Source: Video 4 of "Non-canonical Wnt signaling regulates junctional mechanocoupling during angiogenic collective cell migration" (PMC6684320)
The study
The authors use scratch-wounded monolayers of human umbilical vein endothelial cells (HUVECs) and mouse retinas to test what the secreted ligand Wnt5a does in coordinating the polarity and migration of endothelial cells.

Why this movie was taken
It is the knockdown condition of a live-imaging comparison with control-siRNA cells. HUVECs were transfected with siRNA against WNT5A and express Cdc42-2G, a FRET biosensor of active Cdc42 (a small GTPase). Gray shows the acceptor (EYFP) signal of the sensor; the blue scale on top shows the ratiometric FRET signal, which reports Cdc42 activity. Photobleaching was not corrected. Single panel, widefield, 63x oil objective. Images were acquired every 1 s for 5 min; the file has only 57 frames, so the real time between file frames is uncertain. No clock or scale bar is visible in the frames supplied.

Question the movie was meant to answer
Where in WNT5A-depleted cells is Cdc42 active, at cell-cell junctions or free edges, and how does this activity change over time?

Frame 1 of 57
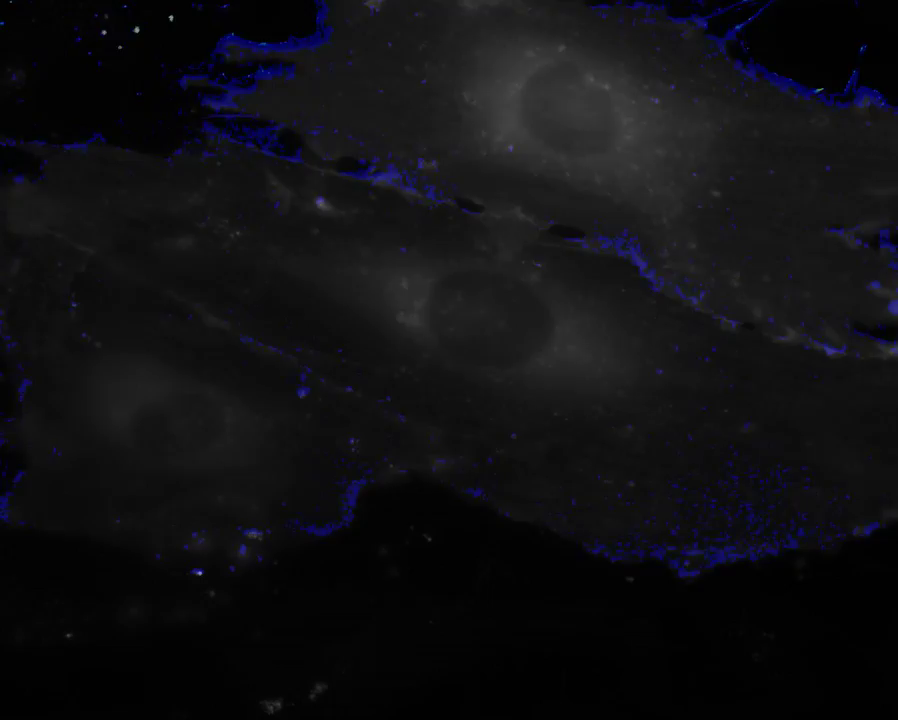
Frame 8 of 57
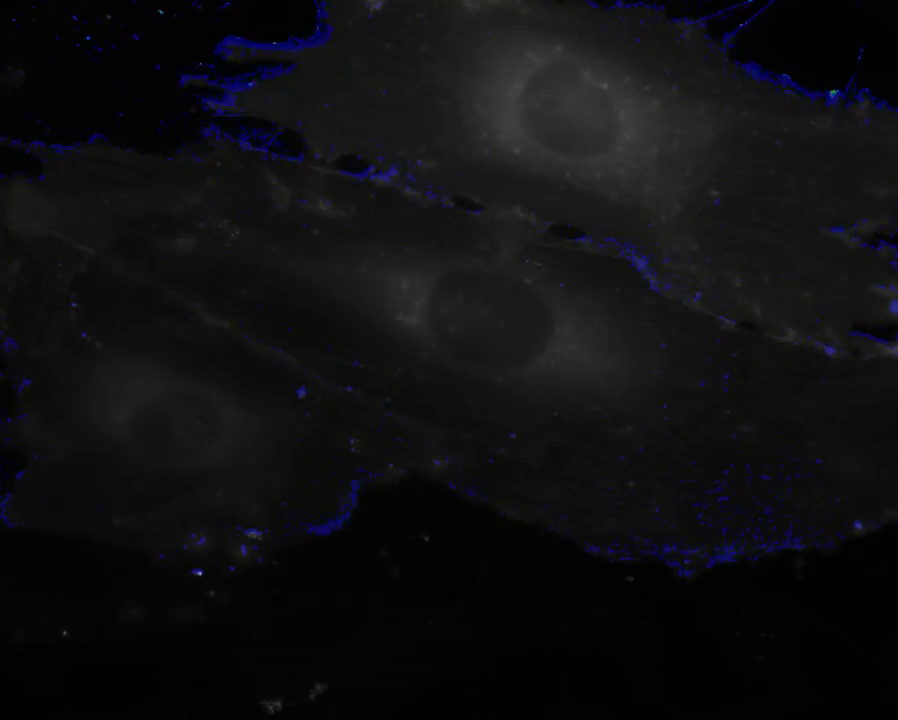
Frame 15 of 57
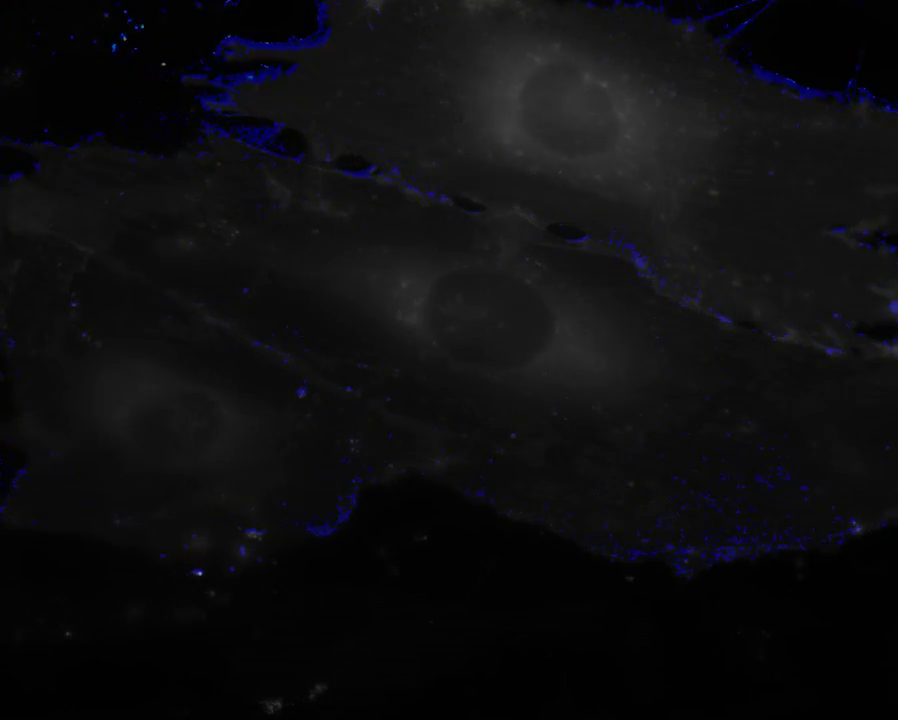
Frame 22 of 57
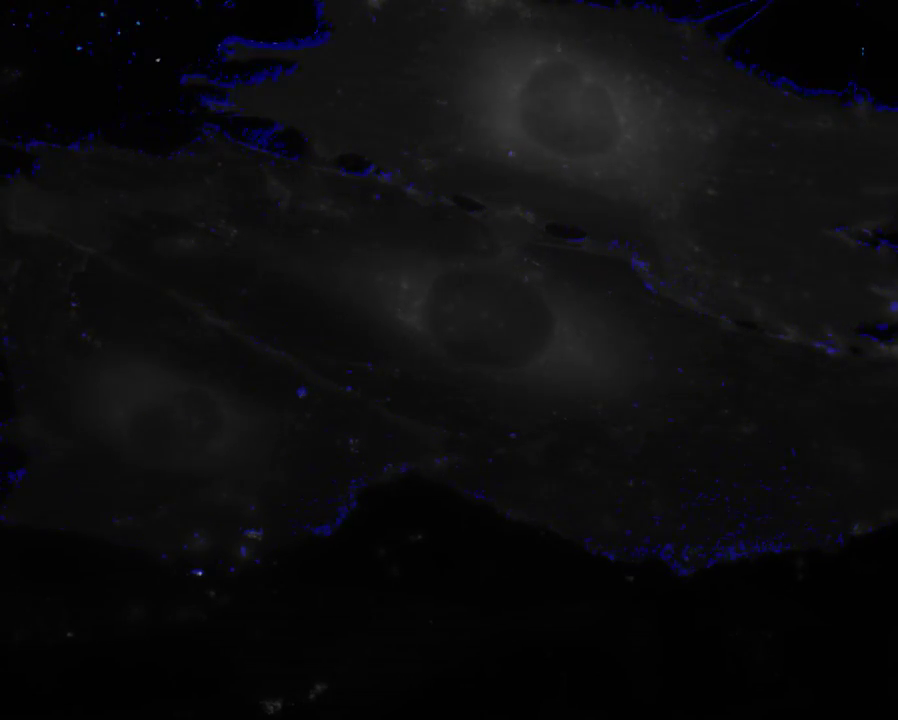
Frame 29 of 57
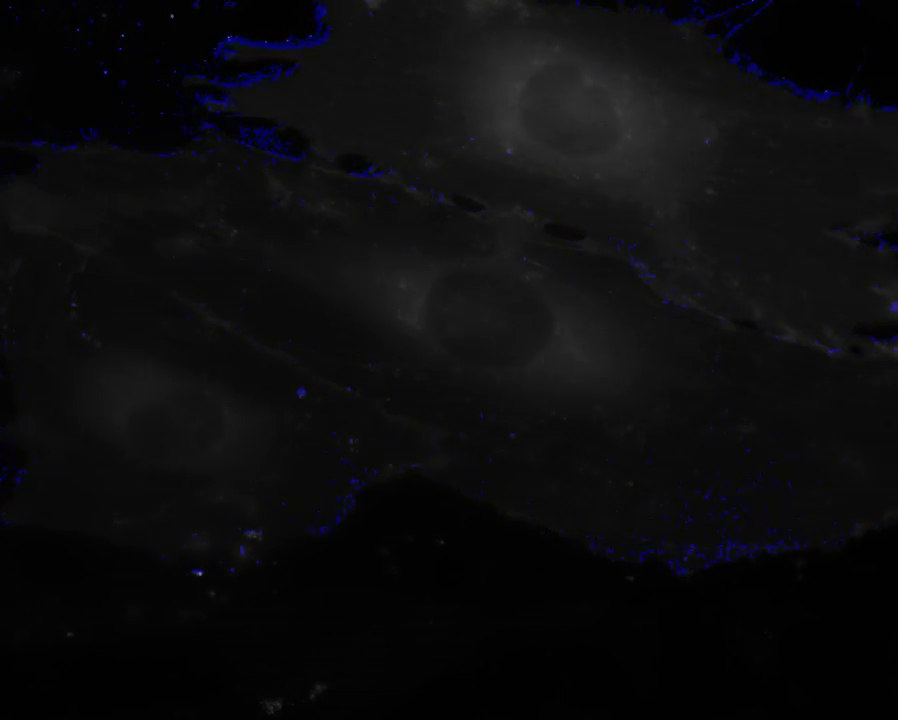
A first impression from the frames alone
Highest-ratio bursts recur at nearly the same short rim segment. Seen: most active pixels in the movie sit at the low end of the scale, but a few reach a clearly higher level. On the far rim these brief maxima return to nearly the same segment beside the upright process, around frames 1, 4, 7-8, 20-21 and more weakly at 50. Single maxima elsewhere on the rim (one at frame 7, one at frame 10) do not obviously repeat. Established: Cdc42 and its effectors can drive filopodia and local actin pulses. Inference: a fixed site may hold an activator that fires repeatedly, perhaps at the process base, while the rest of the rim stays at a steady low level. The notes treat the rim as uniformly lined and do not mention these bursts. A thin, dim fold where the ratio is noisy is the main alternative.

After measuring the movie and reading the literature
Flashes on cell rim, more likely ratio artefact
Brief high-ratio flashes do recur on one short stretch of a cell's outer rim (5 of 6 on that rim), but all sit at the very edge, specks outside the cells flash in the same colours, and control cells flash more, so they are weak evidence for a fixed Cdc42 activation site.

The decisive test cannot be run: the file has no donor channel, and no inactive sensor was filmed. The cause of these flashes is therefore inferred, not shown.

The flashes themselves are real features of the movie. On the upper cell's far rim, colour-level maxima appear at frames 1, 3-4, 7-9, 20 and 26 between x 816 and 838, with sub-threshold signal at 21 and 50; two others, at frames 7 and 10, lie 40-50 pixels to the left. After merging neighbours, 5 of 6 events fall in one 27-pixel window, but chance gives this about 9% of the time. The segment lies beside the thin process, not at its base. A fixed site that fires repeatedly is not established by six events on one rim.

Three measurements lean towards a false ratio. In 8 of 8 events the bright pixels are nearer the outer boundary than the overlay around them. Specks in the cell-free gap, where Cdc42 activity is not credible, flash in the same colours and supply 964 of the movie's 1,549 high pixel-frames, against 195 on this rim. In control cells, whose donor signal is available in Video 1, hot pixels are most frequent at dim margins.

Other measurements lean the other way. I expected the rim to be moving at the moments of flashing. At the burst itself it is slightly further out than a frame earlier, but flanking rim is not (p = 0.75), and the parts of the rim that move most flash least. Two lower free edges show no events at all, so a thin edge alone does not make flashes. In the control the very dimmest pixels are rarely hot, and on one edge some hot pixels are brighter than the cell body. Real Cdc42 activity at a ruffling edge therefore remains a serious rival.

The pattern does not need WNT5A loss: in the one control ratio movie, 13 of 14 free-edge bins flash, up to 14 times each. One field per condition cannot compare rates.

The source paper already counts such maxima. Figure 9N gives peaks per leading edge for 5 control and 6 knockdown edges, with no difference; it does not map their position. False high ratios at thin edges are published (PMC8418531), and so is genuine edge activity with this sensor (PMC4766498).

My estimate is edge artefact 50%, real edge activity 35%, a fixed repeating site 8% and debris 7%. Raw donor and acceptor images with the exposure order, plus an inactive sensor, would decide.

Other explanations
(a) Real brief Cdc42 activity at a ruffling edge, about 35%. For: patches, confined to the upper cell's rims and absent from 2 lower edges; Cdc42-2G reports edge activity that T17N lacks (PMC4766498). Against: flashing cell-free specks, outermost location. Needs the donor and an inactive sensor; neither exists here. (b) A fixed site that fires repeatedly, about 8%. For: 5 of 6 events in one window. Against: p 0.08-0.21; the two events at x 788 and 795 fall outside it; sites lie to the left of the process, not at its base; control edges flash repeatedly at 13 of 14 bins. (c) Drifting debris touching the rim, about 7%. For: 87 events in the gap; against: bursts follow the rim. A WNT5A-specific effect is disfavoured by 1 of 1 control movie, but one field per condition cannot exclude a difference in rate.

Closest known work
PMC6684320 (opened, source) is nearest: it counts brief free-edge peaks in both conditions; what is left is only their position along one rim. PMC8418531 (opened in passages): false high ratios at thin edges from weak donor and background subtraction, and a Cdc42 sensor artefact near the edge; same location, but a steady gradient, not recurring flashes. PMC4766498 (opened in passages): Cdc42-2G edge activity, flat with T17N, GTPase activity fluctuating at sub-minute and micrometre scale in fibroblasts; no fixed endothelial site. Not opened, abstracts only: PMC4528263, PMC10724141, PMC11378911.

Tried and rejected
Edge-movement artefact: suggestive at burst columns, then failed in flanking columns and in the motion-burst correlation; kept only as an unproven part. Generic thin-edge noise: weakened by 0 events on two lower edges. Clustering: not significant; p = 0.012 withdrawn. Pixel-wise depth p = 3e-42 replaced by the event count, since pixels are not independent. Duplicated frames and display saturation rejected. Red channel as acceptor beneath a burst rejected: the colour scale and chroma compression contaminate it. Control donor comparison uses a time-median because the files have 58 and 90 frames.

